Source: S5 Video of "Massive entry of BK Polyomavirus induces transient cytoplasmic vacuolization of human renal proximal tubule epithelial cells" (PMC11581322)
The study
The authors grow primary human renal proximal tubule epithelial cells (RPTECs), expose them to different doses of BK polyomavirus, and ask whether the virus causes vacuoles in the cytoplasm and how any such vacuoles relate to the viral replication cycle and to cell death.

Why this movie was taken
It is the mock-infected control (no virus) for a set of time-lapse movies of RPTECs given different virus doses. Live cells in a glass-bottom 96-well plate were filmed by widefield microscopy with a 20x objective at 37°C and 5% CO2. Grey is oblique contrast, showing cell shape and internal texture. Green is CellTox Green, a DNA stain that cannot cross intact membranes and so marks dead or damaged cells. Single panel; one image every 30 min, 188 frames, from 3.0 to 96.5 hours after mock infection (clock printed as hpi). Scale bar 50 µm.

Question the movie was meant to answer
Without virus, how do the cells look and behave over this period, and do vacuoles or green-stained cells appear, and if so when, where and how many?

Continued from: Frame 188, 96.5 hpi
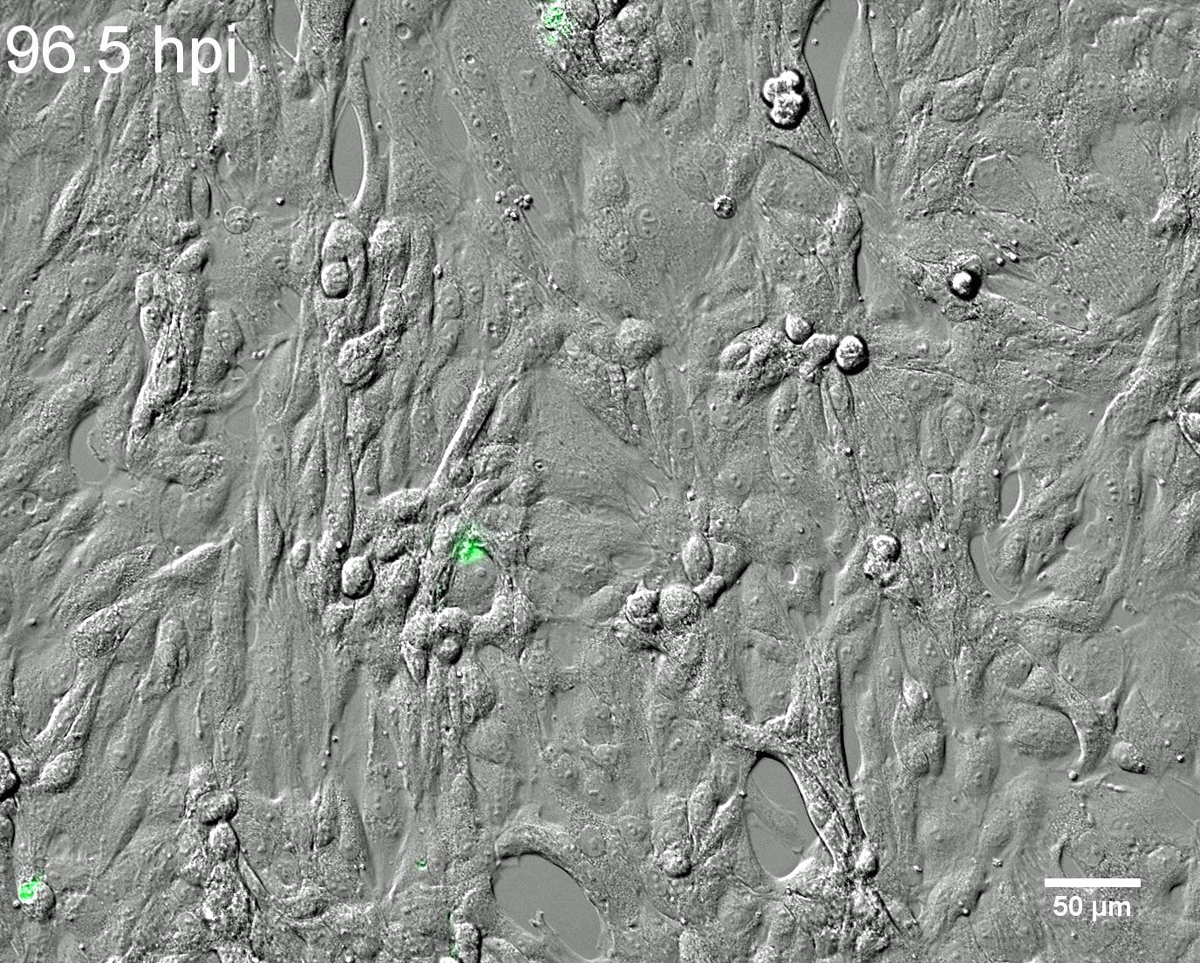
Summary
Proximal tubule cells build an epithelium by crawling, dividing and adhering to one another while actomyosin tension pulls on the sheet. At 3 h these virus-free cells form sparse islands, with more than half of the dish bare. Round pairs that come and go, a few from 6 h and about six at 15 h, mostly without staining, suggest continuing division. The islands join into a network by 27 h (about 23% bare) and a patchy, near-continuous sheet by 39 h (about 13%); after 65 h only a few per cent is bare.

From about 45 h the cells tear and heal this sheet repeatedly. Openings appear within about 30 min to an hour, probably by recoil when adhesion fails, and many close within hours by spreading, too fast for division to explain. Cells gather into parallel bundles, cords and clumps, several of which later loosen. At 96.5 h the sheet is dense but still has holes.

Deaths stay local. Cells typically become refractile or blebbed, then take up CellTox Green between 30 min and several hours later, fitting apoptosis followed by membrane failure.

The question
The movie answers clearly for membrane failure and partly for vacuoles. Without virus, cells spread, multiply and remain motile to 96.5 h. CellTox Green is absent at 3 h and first enters the field at 13.5 h. Seven scattered deaths could be ordered, staining by about 45, 47.5, 48.5, 53.5, 60.5, 70.5 and 79.5 h; a few other stained bodies have unseen origins. The 49, 70, 82 and 96.5 h frames each show only a few stained sites, with no wave.

Small vesicles are present from 3 h. Larger vacuoles are occasional but can last: one vesicle-rich cell kept its vesicles from 27 to about 38 h, and another cell held a single 7 µm vacuole from about 41 to 77.5 h, both excluding dye. Vacuolation was never widespread. Oblique contrast cannot always separate vacuoles from holes or engulfed bodies, so an exact count is not possible. One field cannot give a population rate.

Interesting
1. Cells probably tear their own sheet when contraction exceeds adhesion: smooth, concave edges and sudden openings (67.5–68 h; a 60 µm gap that opens by 80 h and is covered by 81.5 h) support this. I am fairly confident about tension, less about its cause. Low-dose blebbistatin, stronger matrix coating or laser cutting would test it; imaging without repeated illumination would check for light stress.

2. Shape alone misreads death in both directions. The central cluster was fragmented from 42 h but stained only by about 47.5 h, so CellTox Green undercounts early death. Yet a blebbed cell at 39 h respread within an hour, and the upper-right lobed body, several cells drawn together by 75.5 h, stayed unstained to the end. I am confident about the delay, but not about the lobed clump's health. A caspase-3/7 reporter plus annexin V would test this.

3. Neighbouring cells may clear corpses: remnants move with bundles, and the left one fades to faint specks by about 79 h. The seventh death's signal instead collapses into a bright point within 30 min at 84 h. Engulfment is a guess, since dispersal, bleaching or focus could contribute. Membrane-labelled confocal imaging with a pH-sensitive corpse label, with and without KIM-1 knockdown, would test it.

